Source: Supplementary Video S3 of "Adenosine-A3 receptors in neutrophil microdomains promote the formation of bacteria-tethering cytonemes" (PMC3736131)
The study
The authors image living neutrophils isolated from the blood of healthy volunteers and test what the A3 adenosine receptor does in their migration, their thin membrane projections (called cytonemes in the paper) and their dealings with bacteria.

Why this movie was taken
It belongs to the experiments exposing neutrophils to Helicobacter pylori, done after similar ones with E. coli. H. pylori can adhere to the fibronectin that coats the glass. Green is Vybrant DiO, a general membrane stain, on the neutrophil; red is SYTO 83, a nucleic acid stain, on the bacteria. No receptor label or drug is mentioned for this movie. Live confocal imaging at 37 °C with a 63x oil objective; stacks with slices every 0.5 µm, shown as maximum projections or 3D renderings (which one is not stated here). Single panel. The frame interval, total duration and scale are not given, and no clock or scale bar is visible in the first and last frames.

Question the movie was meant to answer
How do the neutrophil and any projections it has behave over time in relation to the bacteria around it?

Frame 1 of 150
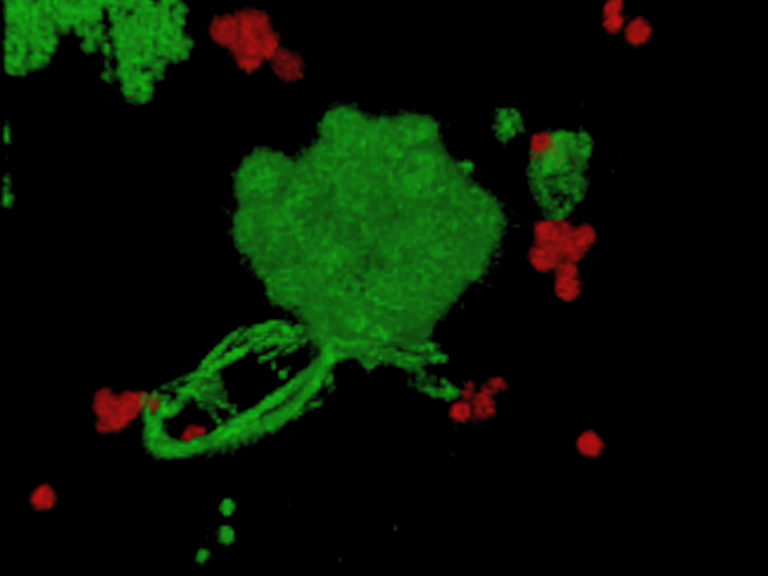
A human neutrophil is already reaching bacteria beyond its cell body through long, thin membrane extensions. Neutrophils normally crawl by pushing out an actin-driven front and retracting the rear, then engulf microbes they touch. Earlier work shows they can also form cytonemes, long tubulovesicular membrane strands that bind bacteria at a distance. In the wider study, A3 adenosine receptors are tested as regulators of this behaviour, but no receptor is labelled here, so the movie can show only what the membrane and bacteria do.

The DiO-stained body is broad and spread, with rounded lobes along one margin that may be protrusions or blebs; a single frame gives no direction of travel. From the opposite margin, several strands leave a narrow base and curve into a loop. The loop's far end meets a SYTO 83-stained H. pylori cluster, and a smaller group lies within it. A shorter, broken-looking extension reaches close to another clump. Touching in a projection does not prove binding, and no clear bacterial signal lies over the body, so uptake is not evident. Other bacteria sit alone or in clumps, probably on the fibronectin. Separate membrane pieces, one overlapping a bacterium, could be shed material or parts of other cells. The test is whether the strands hold, move or deliver bacteria.

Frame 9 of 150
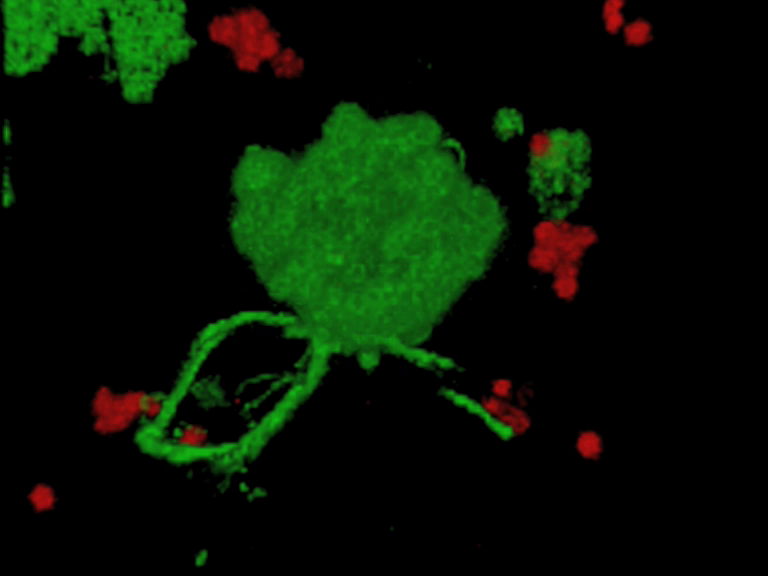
The neutrophil stays put and keeps its lobed outline while its membrane strands rearrange, so the action is in the extensions rather than in crawling. The loop's limbs bow outward, and the several strands near its base now read as one or two thicker cords. They may have bundled together, or flexible strands moving during the stack may have looked frayed and doubled before. The cluster at the loop's far end and the small group inside the loop hold their places, so the loop is not hauling bacteria in.

The shorter extension now reaches about twice as far beyond the body margin, lying straight along its bacterial clump. It may have grown, unbent or tilted into view. The clump has regrouped slightly farther from the cell, while bacteria away from the strands have not moved. This strengthens the case for mechanical contact, probably a push or drag by a strand that swung or lengthened, though a weakly attached clump could also shift in the medium. The break in this extension may be a stretch missed by the imaging. A small curved strand also now stands out from the opposite margin, and two free membrane pieces beyond the loop have gone, so unattached material drifts here.

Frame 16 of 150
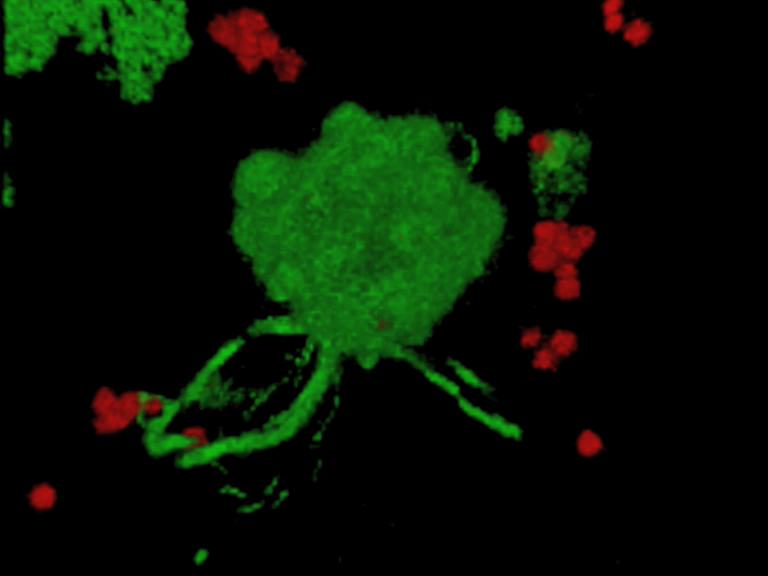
The neutrophil's extensions stay extended and keep moving, but one bacterial group has parted from the strand it touched. The clump beside the shorter extension is gone from that spot, and a group of about the same size now sits beyond the strand's reach, between it and the large cluster flanking the body. This is probably the same clump, released from a weak contact by a strand's swing or carried off by the medium, but the transfer itself is not seen. It was not drawn to the body.

A second, much finer strand now shows as a dotted arc outside the main loop, where only a few scraps lay before; gaps of this kind are expected if it moves while the stack is taken. The shorter extension now runs almost unbroken from the body, supporting the idea that its earlier gap was an imaging miss. A second segment lies beside it. Offset breaks in the loop may likewise come from movement during the stack, or mean that it is several overlapping strands. Its bacterial contacts hold, so they look more stable. A faint bacterial signal over the body near the strand bases could be a microbe above, below or inside it; one frame cannot show uptake.

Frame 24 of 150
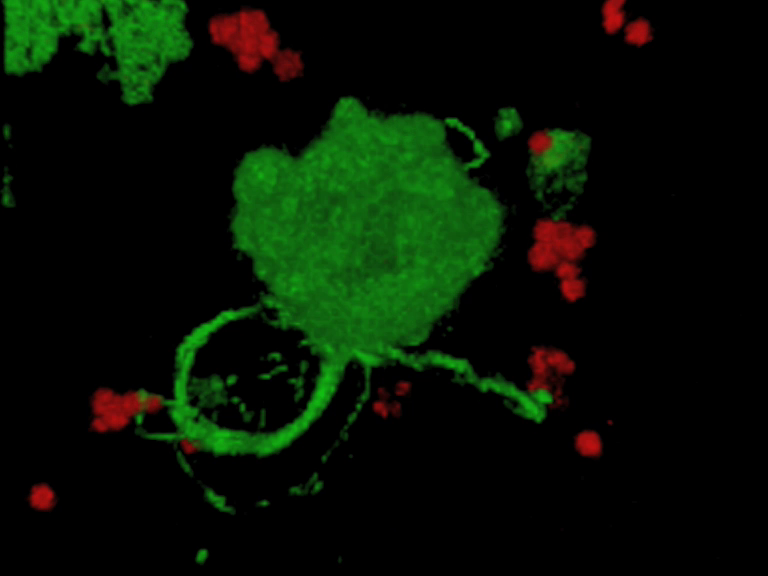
The neutrophil's extensions behave as flexible strands attached to a stationary body, and their bacterial contacts are now under test. The thick loop has rounded into an almost unbroken ring, supporting motion during the stack as the cause of its earlier offsets. Its far end has drawn back from the large H. pylori cluster, yet fine DiO-stained threads still span the gap and the cluster stays put. This suggests membrane tethering to well-anchored bacteria, though force cannot be read here. The cord has swept across the smaller group, which now lies on the loop's outer edge rather than within it. The much finer, beaded strand outside the ring now makes a fuller arc.

The shorter extension's tip now overlaps the shifted clump, which has come back toward it, a possible renewed contact. That clump is still about its original size, so it is probably the one that parted from this strand. Another group, only about a third as large, now lies near the strand bases and is more likely a separate arrival. The faint signal over the body has gone; that microbe may have moved out from above or below it, perhaps into this group, which weakens the case for uptake.

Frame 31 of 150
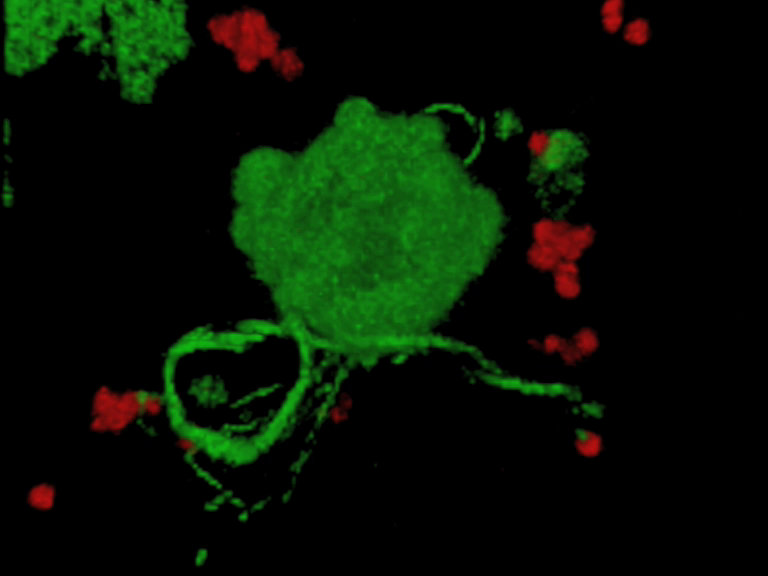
The neutrophil's strands are changing partners while its body stays put, which fits flexible tethers making both lasting and brief contacts. The main loop has narrowed, and its two limbs now meet at one point on the body margin, where the tapered stem seen earlier has flattened. The strand bases have probably slid together or been drawn in by the cell cortex, although a loop tilting in depth would look similar in a projection.

The contact I suggested for the shorter extension did not last: the loose clump has moved away, and the strand now reaches past it toward a single bacterium that has not moved, with a bit of membrane on that bacterium. The loop still touches the large cluster, but the fine threads are less complete. The outer beaded strand has straightened into a V from the small group on the loop, as if held there. The group near the strand bases has shifted beside it, perhaps by being caught or by drifting. No bacterium has visibly entered the body.

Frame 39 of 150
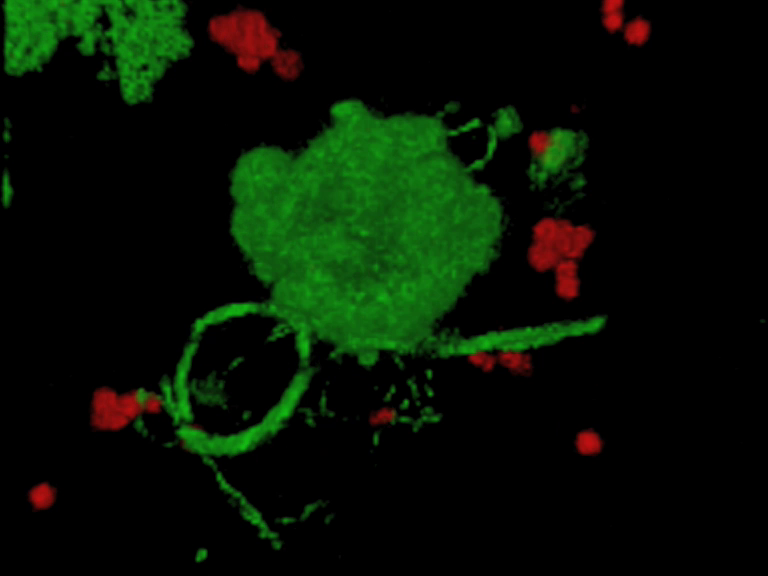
The neutrophil's shorter extension swings through a wide arc and straightens, and a bacterial group is now nearer the body, the first sign in this movie that a strand might bring bacteria closer. The loose clump it had passed now lies along its flank, well inside its tip. The strand may have caught and dragged the clump, or the clump may have drifted there; the real test is whether they now move together. The single bacterium it had reached toward stays put and has lost its bit of membrane, so that contact was brief or only an overlap.

The loop has rounded again and its limbs meet the body apart, so the convergence I noted was reversible and more likely flexing or tilt than a lasting draw-in by the cortex. Fine threads still bridge to the anchored large cluster. The outer strand's body-side limb now shows as scattered pieces around the small group, which has moved away from the loop. Fast movement during the stack could produce this, so breakage is unproven. Uptake is still not visible.

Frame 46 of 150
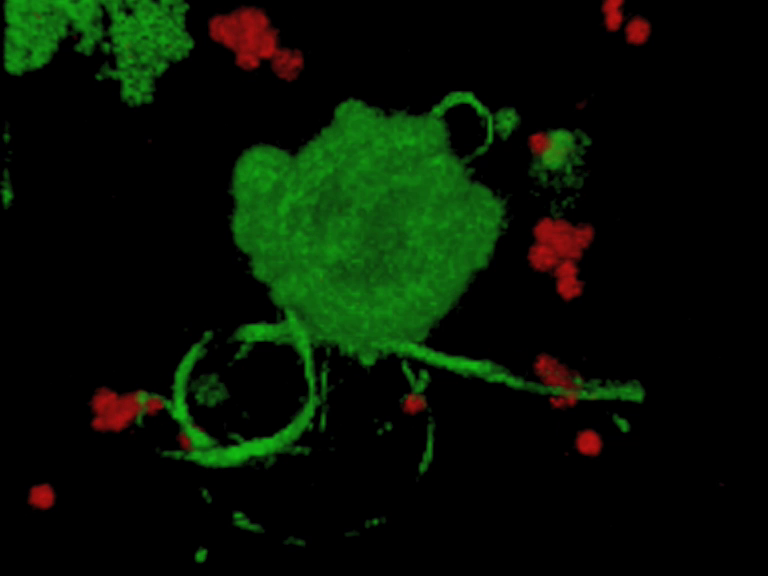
The neutrophil's shorter extension and its bacterial clump have now moved together, the best evidence so far that an extension holds bacteria. The strand has swung away from the body and reaches farther out. The clump has gone outward with it, lying across the strand at about the same distance behind the tip, which suggests adhesion, although a shared push from the medium remains possible. The approach to the body I noted was therefore a swing, not delivery. The added reach may be straightening or a change of tilt rather than growth.

The outer fine strand now traces a wide, dotted arc from the loop toward the small group near the body, where a forked piece of membrane touches the bacteria. This favours rapid movement during the stack over breakage, and the group may be held by it. It sits slightly nearer the body, but no uptake is visible. The main loop stays threaded to the anchored large cluster, and the fine strand on the opposite margin now reads as a nearly complete arch.

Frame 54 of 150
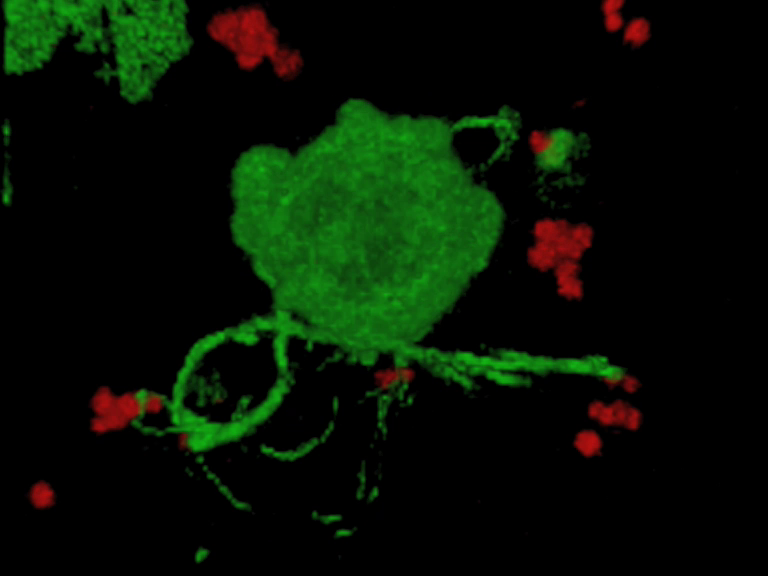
The neutrophil now has a bacterial group close to its surface, the clearest sign so far that a membrane strand may be drawing bacteria in. The small group near the strand bases has roughly halved its distance from the body. A short DiO-stained bridge spans the remaining gap, and the outer beaded strand, now a narrow V, still ends on it. Two successive approaches with membrane attached fit reeling-in or shortening of a tether, but a swing like the other extension's could look the same. The group remains outside the margin, so this is not uptake.

The shorter extension has swung back toward the body's flank and frayed into parallel segments, probably from motion during the stack. Its clump did not follow: most of it lies beyond the strand, with a few bacteria at the tip. This weakens my case for firm adhesion; the clump probably slid outward or partly detached. The main loop has narrowed and its limbs converge again, while its threads to the large cluster persist.

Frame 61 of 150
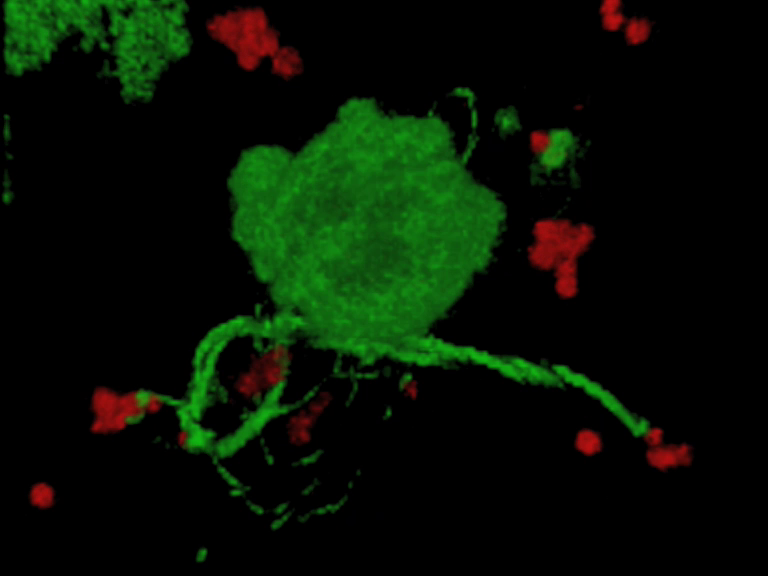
The neutrophil's shorter extension now moves with its bacterial clump, restoring the case for adhesion that I weakened last time. The strand has swung away from the body's flank and bowed outward. It now reaches more than four-fifths of the body's diameter beyond the margin, over three times its reach at the start, so it has probably lengthened as well as swung, though a tilt into view would add to this. The clump has travelled the same way and still sits at the tip, while the lone bacterium beside it has not moved. A general current would spare that one only if it is stuck to the fibronectin, so adhesion at the tip is likely, but flow is not excluded. The clump has ended up farther from the body.

The apparent drawing-in of the other group did not hold. Only a small bacterial remnant with a scrap of membrane remains near that place, while two smeared groups now lie within and beside the main loop, among the outer strand's scattered pieces. Together they carry about three times the SYTO 83 signal of the earlier group, so newly arrived bacteria are the likelier reading, although one tethered group caught at several positions during the stack could also look larger. Threads still bind the loop to the anchored large cluster, and no uptake is visible.

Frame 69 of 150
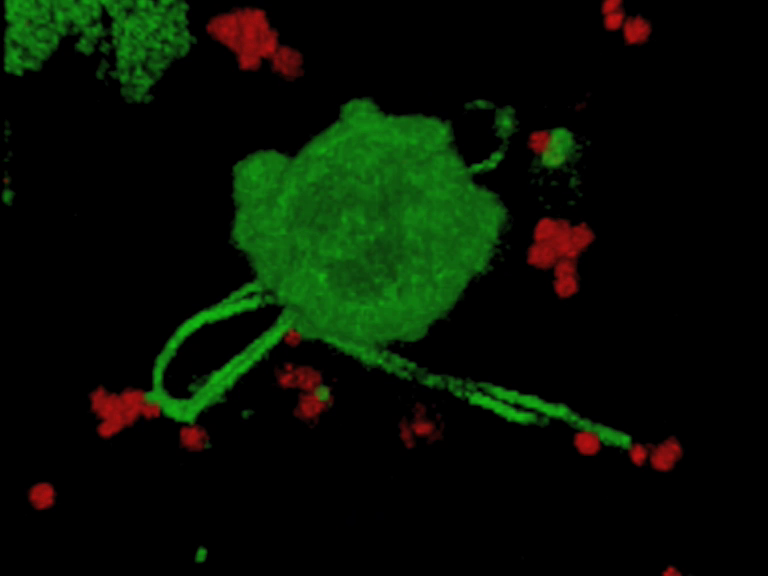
The neutrophil's main loop has swung toward the anchored H. pylori cluster and now meets it directly, where threads spanned a gap before. The loop has drawn out into a long, narrow ring while the cluster stays put, so the strand is moving to the bacteria, perhaps by its tethers shortening or simply by flexing.

The outer beaded strand is no longer visible. It may have retracted, joined the loop, broken or left the imaged depth. The loose bacteria have spread into two smeared groups, one carrying a round bit of membrane, so several separate groups now seem likelier than my single tethered group. Their blur fits continued movement, with no visible link to the body.

One bacterium now lies at the body margin beside the loop's base, a possible contact but not uptake. The shorter extension has straightened across the fixed single bacterium. Its tip pulled back slightly and the nearest bacterium shifted with it, which modestly supports adhesion, though a small gap is now visible.

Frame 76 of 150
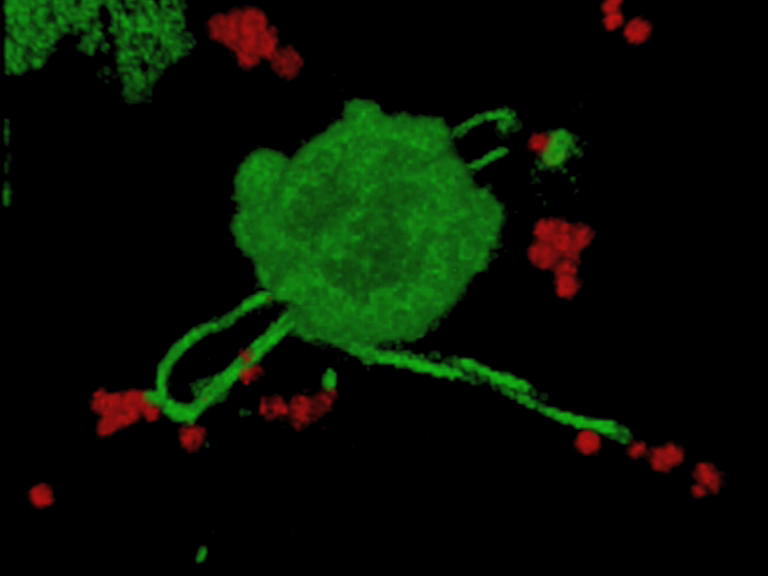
The neutrophil's main loop now looks like the stable contact, while loose bacteria keep changing places around it. The loop's far end remains against the anchored H. pylori cluster without moving it, which favours adhesion over a passing touch, though not pulling.

The bacterium I placed at the body margin is gone from there, and a small group now overlaps the loop's near limb. It may be the same microbe with others, caught by the strand or simply lying above or below it. The margin contact therefore gave no visible uptake. The other loose group shifted and stretched out with its round bit of membrane still at its edge, so that fragment is probably stuck to it. The smeared group farther out has vanished, and a new one lies beyond the shorter extension's tip, perhaps carried by the medium.

That extension has bowed in its middle while its tip barely moved, as if held near the fixed single bacterium. The gap to the next bacterium persists, weakening my case for adhesion there.

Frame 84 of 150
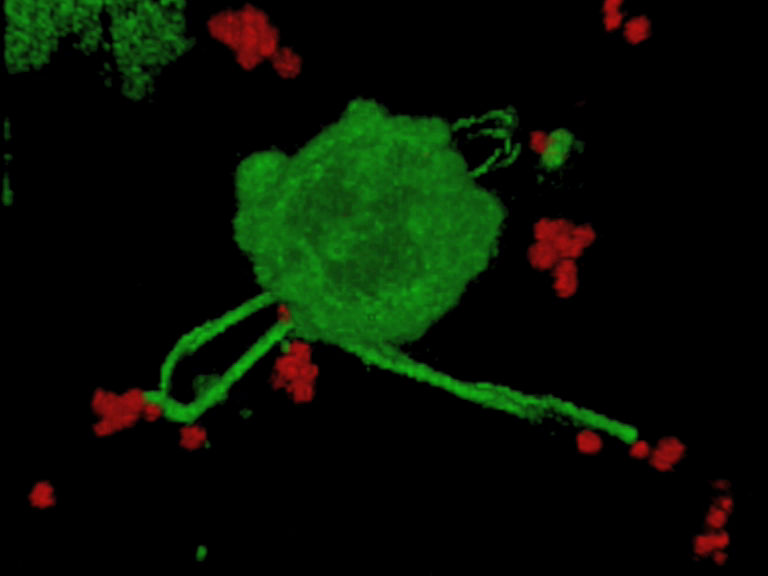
The neutrophil again has loose bacteria close to its body, and a scrap of membrane now lies between them and the cell. The stretched group has gathered into a compact clump beside the loop's base, with a small DiO-stained piece in the narrow gap. If this is the fragment seen on that group before, it has turned toward the body and could be part of a short tether. No continuous strand shows, so drift or a swing remains possible, as in the earlier approach that reversed.

The group overlapping the loop's near limb has gone, so that contact was brief or only an overlap. A small bacterial signal now sits at the margin between the loop's limbs, perhaps part of that group, but it gives no proof of uptake. The loop still holds against the anchored cluster.

The shorter extension has straightened, bringing its tip to the next bacterium, which barely moved. Its earlier gap therefore reflected bending of the strand, and this renewed contact does not show pulling. The opposite arch has frayed into several strands, probably from motion during the stack.

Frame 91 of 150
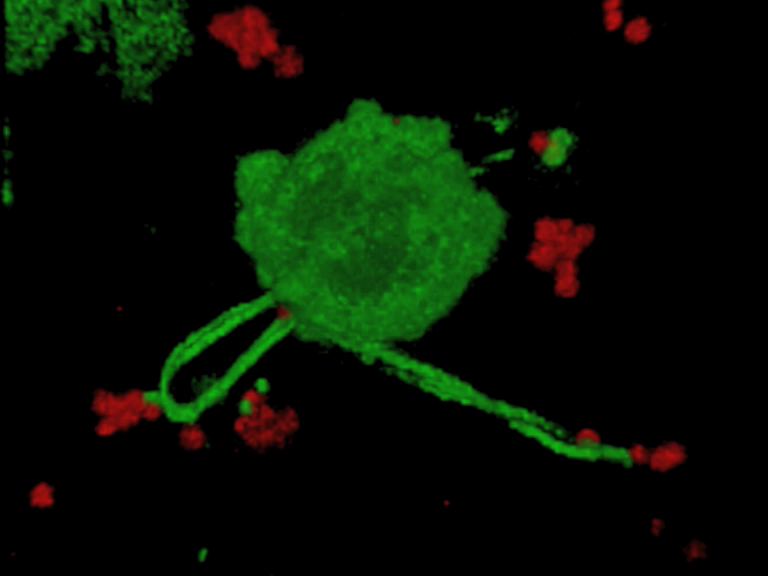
The neutrophil's latest close approach to loose bacteria has reversed, so proximity again did not lead to capture. The clump beside the loop's base has moved back out and loosened. Two round DiO-stained pieces now sit on its edge, one or both perhaps the scrap I placed in the gap; membrane stuck to the bacteria explains this better than a short tether to the body. No strand links them now, so drift or a hidden swing could have carried the clump.

The bacterium between the loop's limbs has stayed at the body margin, making a real contact there more likely, though without visible engulfment. The loop still holds against the anchored cluster.

The shorter extension has swung to the other side of the fixed single bacterium without displacing it, while its tip stays at the next bacterium. A flexible strand held near its end would do this, which supports a tip contact. Its offset segments, and the opposite arch's broken pieces, probably reflect motion during the stack.

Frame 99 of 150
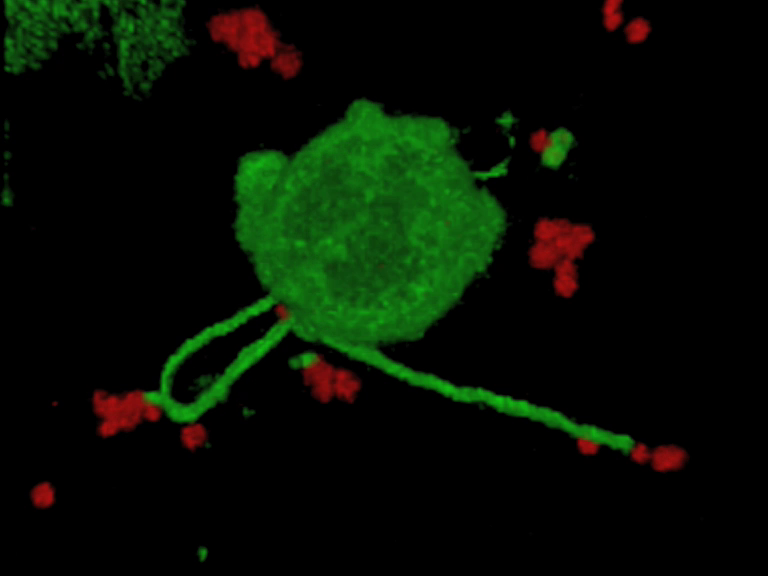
The neutrophil has loose bacteria near its body for a third time, and the clump carries its membrane with it. The loosened clump has jumped in toward the body between the loop and the shorter extension, compacting on the way, while the nearby single bacteria and the anchored cluster stayed put. The DiO-stained pieces now sit together on the clump's body-facing edge, which supports membrane stuck to the bacteria. They also faced the cell on the last approach, so a tether too thin or fast to image is possible, but a gap remains. The move falls between successive stacks, so its path is unseen, and drift explains it as well.

The shorter extension now reads as one smooth cord, so its offset segments were motion during the stack. It has swung back across the fixed single bacterium while its tip stays at the next one, again as if held there. The loop and the bacterium at the margin between its limbs hold their places, still without visible uptake.

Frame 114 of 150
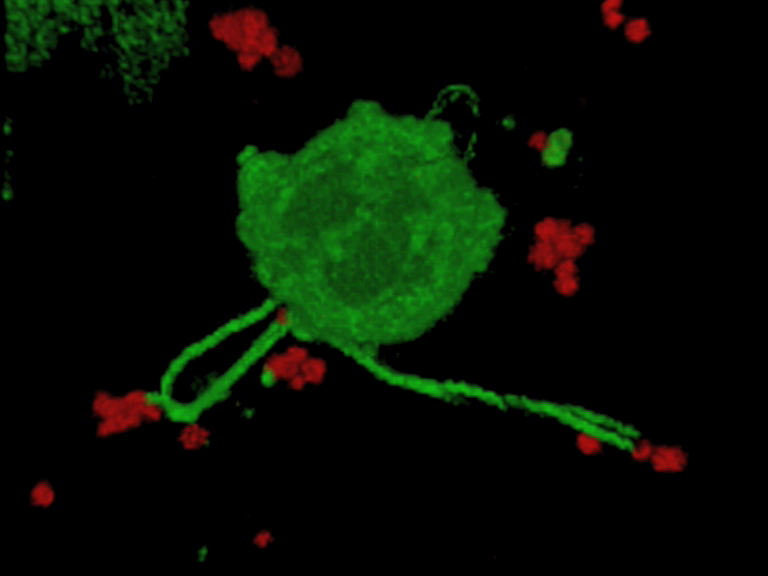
The neutrophil keeps its loop and the bacteria at the loop's base in place, while the loose clump tumbles beside the body without coming into contact. The clump has shifted slightly toward the loop's base and turned, carrying its DiO-stained membrane from the body-facing edge to the outer edge. That argues against my suggestion that this membrane is part of a tether to the cell; it is more likely a fragment stuck to the bacteria. The clump lingers nearby this time, but no visible strand holds it, and a newly arrived single bacterium farther out shows that bacteria still drift through.

The shorter extension bows in its middle while its end stays by the next bacterium, again as if held there. It looked doubled first near the body and now near the tip, which fits a flexing strand, or two strands that bundle and part. The bacterium at the margin between the loop's limbs persists, which strengthens the case for contact there, but no engulfment is visible.

